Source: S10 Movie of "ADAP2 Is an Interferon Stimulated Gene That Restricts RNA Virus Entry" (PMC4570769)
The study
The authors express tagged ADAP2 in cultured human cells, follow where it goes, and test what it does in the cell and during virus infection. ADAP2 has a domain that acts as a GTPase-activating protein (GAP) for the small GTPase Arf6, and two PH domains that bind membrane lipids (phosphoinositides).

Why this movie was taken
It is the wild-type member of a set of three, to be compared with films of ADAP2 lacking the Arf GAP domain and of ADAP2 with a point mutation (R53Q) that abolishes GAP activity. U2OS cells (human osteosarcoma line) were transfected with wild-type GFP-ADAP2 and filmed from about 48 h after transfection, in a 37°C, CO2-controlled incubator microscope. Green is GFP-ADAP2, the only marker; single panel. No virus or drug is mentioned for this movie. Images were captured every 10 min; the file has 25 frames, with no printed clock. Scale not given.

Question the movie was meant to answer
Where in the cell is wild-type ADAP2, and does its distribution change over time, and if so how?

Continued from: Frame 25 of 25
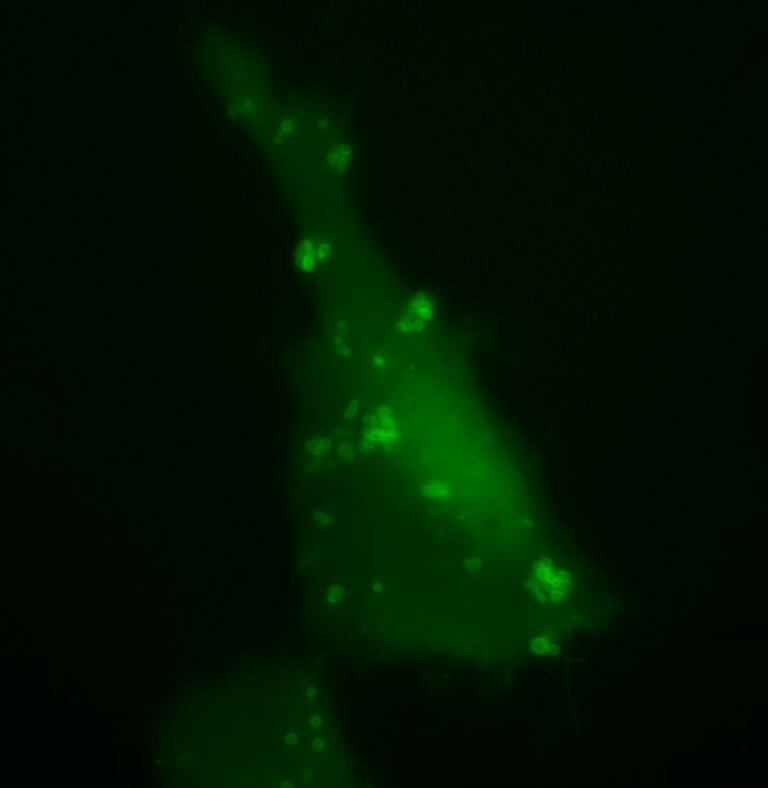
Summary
ADAP2 probably cycles between the cytosol and phosphoinositide-bearing membrane, where it could switch Arf6 off. At 0 min (frame 1), GFP-ADAP2 is diffuse, with discrete spots mostly in the extension and along the margins. At 30 min (frame 4), when the image also sharpens, some are seen to be rings, as expected for a coat around an unlabelled lumen. Recruitment comes and goes at edge sites: one flank and the neighbouring cell carry bodies early, are bare at 60 min (frame 7), and hold more by 90 min (frame 10). Band or streak profiles followed by rings suggest ruffles closing into macropinosomes, though 10 min spacing prevents certain tracking.

From about 120 min, coated vesicles group inside the far corner. By 150 min (frame 16), an arc of rings lies near the presumed nuclear region, and by 170 min (frame 18) it is a compact cluster, apparently supplied from the flank. Clusters form at several sites by 210 min (frame 22), some later loosening. At 240 min (frame 25), large rosettes keep separate rims, favouring tethering over complete fusion. Small peripheral structures and the diffuse pool remain.

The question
Wild-type ADAP2 is in a diffuse, probably cytosolic pool and on discrete structures, many of them ring-shaped and vesicle-like. Its distribution changes: mainly peripheral spots (frame 1) give way to more widespread rings (frame 10), then to clusters deeper in the cell, including one beside the nuclear region (frames 18, 22 and 25). In the cell body, about 5% of the structure-bound signal lies farther than one large-ring width from the edge at first, roughly half by frame 13, and 70 to 80% at the end. Peripheral structures persist, so this is not wholesale relocation.

The movie answers clearly that ADAP2 is dynamic, and partly how it moves. Inward vesicle transport fits best, but local recruitment and coat loss could contribute, and the cell margins soften in the later frames, so a higher focal plane may exaggerate the deep pool. In the companion films, GAP-dead R53Q stays mostly diffuse with sheet-like patches at the edge and no such ring clusters, while ADAP2 lacking the GAP domain fills solid-looking bodies and a bright inner mass. That suggests GAP activity matters, but one main cell per film and overexpression leave it unproven, and one marker leaves vesicle identity open.

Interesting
1. Vesicles cluster without obvious fusion. Rims stay distinct in frames 18–25, and groups reopen. In other cells, GTP-locked Arf6 leaves PI(4,5)P2-rich vesicles stalled and aggregated at the periphery (PMC6539230), so clustering with an Arf6 GAP is notable; overexpression might stall maturation. ADAP2 also binds and stabilises microtubules in HeLa cells (PMC3527619), a possible link to tracks. Confidence: high for grouping, low for cause. Test with lower expression, PI(4,5)P2, PI3P, Rab5 and LAMP1 markers, nocodazole, and fast 3D imaging.

2. Recruitment is local and repeated. The concave site and the opposite flank both lose and regain structures. Local ruffling or lipid synthesis could set these sites. Confidence: moderate, given focus changes. Test with actin and phosphoinositide sensors, fluid-phase dextran, and macropinocytosis inhibitors.

3. A compact spot persists near the nuclear region. It is clear by frame 4, jumps toward the extension between frames 12 and 13, then stays just off the nuclear region, apparently solid beside changing rings. It could be a late compartment, a centrosome-associated structure or an aggregate. Confidence: moderate that it is one object, low for identity. Test with LAMP1 and centrosome markers and FRAP.

